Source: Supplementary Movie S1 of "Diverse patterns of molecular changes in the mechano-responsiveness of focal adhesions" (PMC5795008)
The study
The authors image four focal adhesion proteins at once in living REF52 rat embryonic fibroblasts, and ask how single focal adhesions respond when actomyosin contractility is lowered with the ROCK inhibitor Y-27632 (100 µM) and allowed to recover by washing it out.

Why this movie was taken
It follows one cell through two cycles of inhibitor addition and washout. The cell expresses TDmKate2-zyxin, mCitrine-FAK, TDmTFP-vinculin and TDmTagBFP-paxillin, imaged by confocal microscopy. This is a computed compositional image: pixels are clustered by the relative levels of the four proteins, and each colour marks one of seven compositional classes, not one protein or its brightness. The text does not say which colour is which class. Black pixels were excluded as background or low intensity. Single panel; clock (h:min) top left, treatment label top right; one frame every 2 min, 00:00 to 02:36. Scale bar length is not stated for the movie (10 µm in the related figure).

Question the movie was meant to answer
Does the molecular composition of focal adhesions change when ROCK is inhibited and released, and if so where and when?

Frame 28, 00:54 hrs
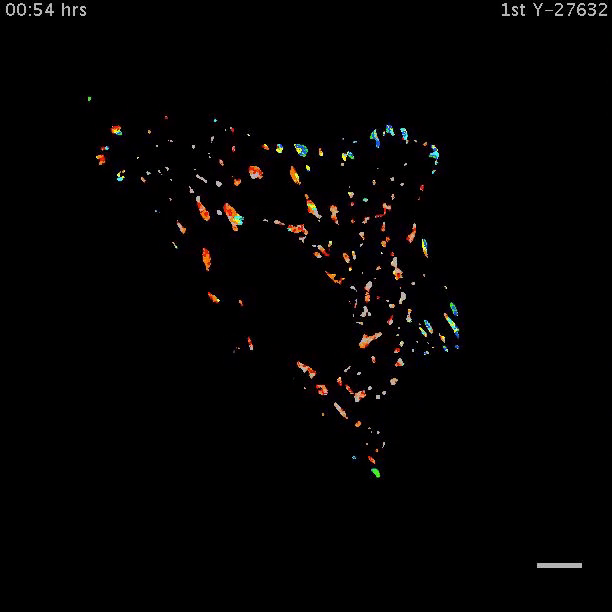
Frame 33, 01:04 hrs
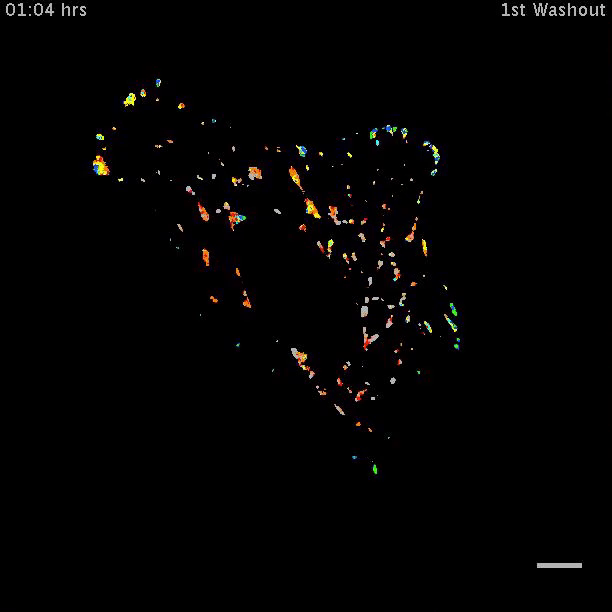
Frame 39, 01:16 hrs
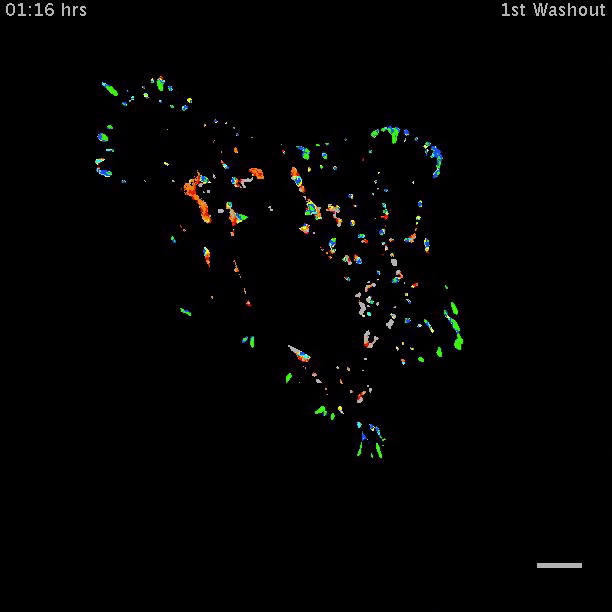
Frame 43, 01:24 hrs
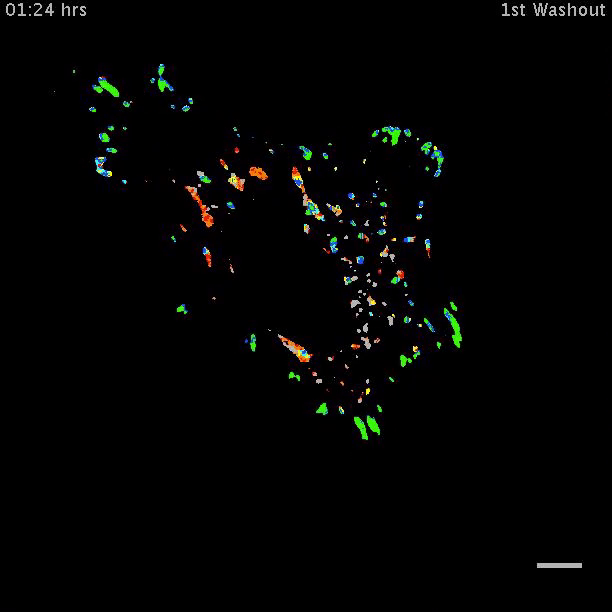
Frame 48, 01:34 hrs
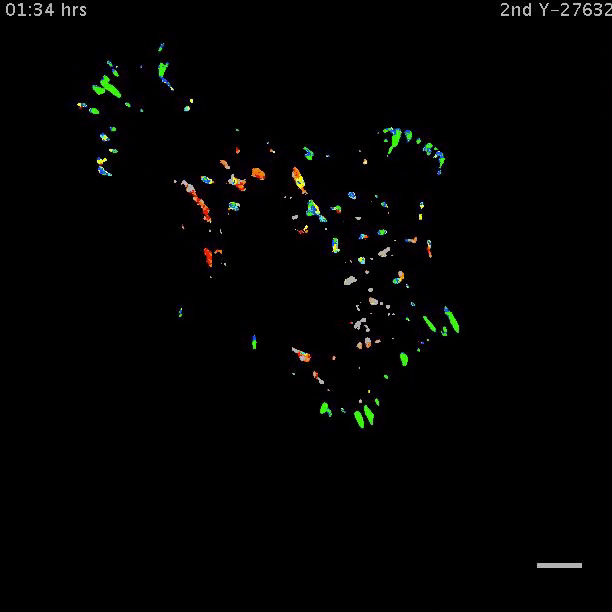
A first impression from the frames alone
A central class appears in the first dose and never reverts, even expanding as the margin recovers. Seen: a class almost absent at 00:00 spreads through the centre by about 00:44, survives both washouts and barely changes in the second dose. Several of its sites merge into a larger patch at 02:12-02:24 while the margin returns to the dominant class. Marginal adhesions finish in their starting class, which argues against a simple global bleaching shift, though weak sites are more sensitive to offsets. Inference: a one-way conversion, perhaps to fibrillar or ILK-type low-tension adhesions, or a non-adhesive pool near the cell body.

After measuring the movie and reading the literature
FAK-rich central spots outlast drug in two cells
Blocking contractility was followed by a build-up of FAK-rich spots near the nucleus that outlasted drug removal in two of five filmed cells, but individual spots came and went, and whether they are adhesions or FAK inside the cell was not tested.

The tests that would settle what these spots are, membrane position, compartment markers, raw ratios per site and a full untreated series, cannot be run on this material. Shape and motion could be measured, and did not favour vesicles: grey objects are no rounder than zyxin-rich ones and only slightly more mobile.

What is seen in Movie S1 is clear at the level of the population. Grey is signature F, highest in FAK and low in zyxin. It is nearly absent for 28 untreated minutes, rises about 10 minutes into the first dose, survives washout, barely changes in the second dose and is largest at the end: about 0, 290, 360, 310 and 620 px after removing the scale bar.

It is not one-way at single sites. Of 36 grey objects at 00:54, five were grey, eleven zyxin-rich and twenty gone by 01:18; of 18 at 01:58, six were grey at 02:30 (matched by position without drift correction). Many grey sites are ordinary adhesions passing through a FAK-rich state as zyxin leaves and returns, while a lower central band stays grey.

Nor is it general. Lasting accumulation occurs in 2 of 5 cells, S1 and S3. S3 already has grey at its nuclear edge before drug, rises strongly in dose 2 and falls by late washout 2, unlike S1. S5 reverts, S4 is very weak and S2 shows none.

Figure S4 gives the best clue. The same cell's FAK channel shows central dots during drug and many bright round dots after washout, where the movie is grey, without the same pattern in vinculin. But zyxin and paxillin also show central spots, so the dots are FAK-enriched, not shown to be FAK-only. I favour FAK-rich material near the nucleus mixed with low-zyxin adhesions, at about even odds. Graded protein loss alone is the main rival; filtering or autofluorescence could contribute.

ILK-type low-tension adhesions are unlikely: the nearest paper opened finds that central dots formed under Y-27632 in HeLa cells appear to lack FAK.

The source already states that composition F is the exception to decline on first washout, and Figure 3D-E plots its rise, weak later steps and failure to return to baseline, with partial decline in washout 1. Figure 5 and several supplementary plots were not viewed. What remains is a small lead from one or two cells, not a demonstrated conversion.

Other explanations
1. Ordinary graded loss, 30%: zyxin leaves early and FAK late, so shrinking adhesions look FAK-rich and regain zyxin on washout. For: red/orange to grey to blue/green sites, 11 of 36 zyxin-rich later, 17 of 36 grey sites lay on earlier coloured sites, ordinary shape and motion, and nearly all of S5; known exit order in HeLa cells. Against as sole cause: the FAK dot field after washout and grey outlasting marginal recovery in 2 of 5 cells.
2. Conversion to ILK/kindlin-2 low-tension or fibrillar adhesions, 7%. For: dot-like, central, under drug. Against: such dots appear to lack FAK in the nearest opened paper; most sites do not last. No marker test.
3. Bleaching, background filter, autofluorescence or clustering, 13%. For: per-protein whole-cell bleach scaling and a 6 µm box filter could favour perinuclear signal; autofluorescence at 530-565 nm is not excluded; S3 grey precedes drug. Against: S1 flat for 28 untreated min, onset near drug addition, FAK-channel dots, marginal class recovers. The untreated stretch is too short to exclude later drift.

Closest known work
PMC5795008 (source, opened): reports and plots the rise of F and its failure to fall like D and G; does not separate dots from adhesions.
Nearest other paper opened, PMC3767655 (passages): Y-27632 releases zyxin first and FAK, vinculin and kindlin-2 last; central dot-like adhesions formed under drug hold ILK, kindlin-2 and low paxillin and appear to lack FAK and zyxin (HeLa, 10 µM). Same: central dots under ROCK inhibition. Differs: FAK is the highest component here; REF52, 100 µM, two washouts.
Left as new: only a candidate FAK-rich dot population beside the nucleus after washout, in one cell with FAK images shown, with grey accumulation in a second.
Abstract only: PMC8281050 (FAK/integrin-positive recycling endosomes), PMC5376188 (active Src routed to autophagic structures; FAK binding by Ambra1), PMC6639384 (adhesion dynamics depend on location). None supplies a test here.

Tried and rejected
Nearest-palette classification counted compression-blended edges as grey and gave a false baseline near 1,500 px; replaced in a check. The scale bar was identified as constant grey. Steady accumulation during untreated imaging: not seen in S1. One-way conversion of single sites: against the data for most sites. A general effect: rejected, 2 of 5. Shape and motion tests for vesicles: came out against or uninformative. Merging into the late patch: not tracked.

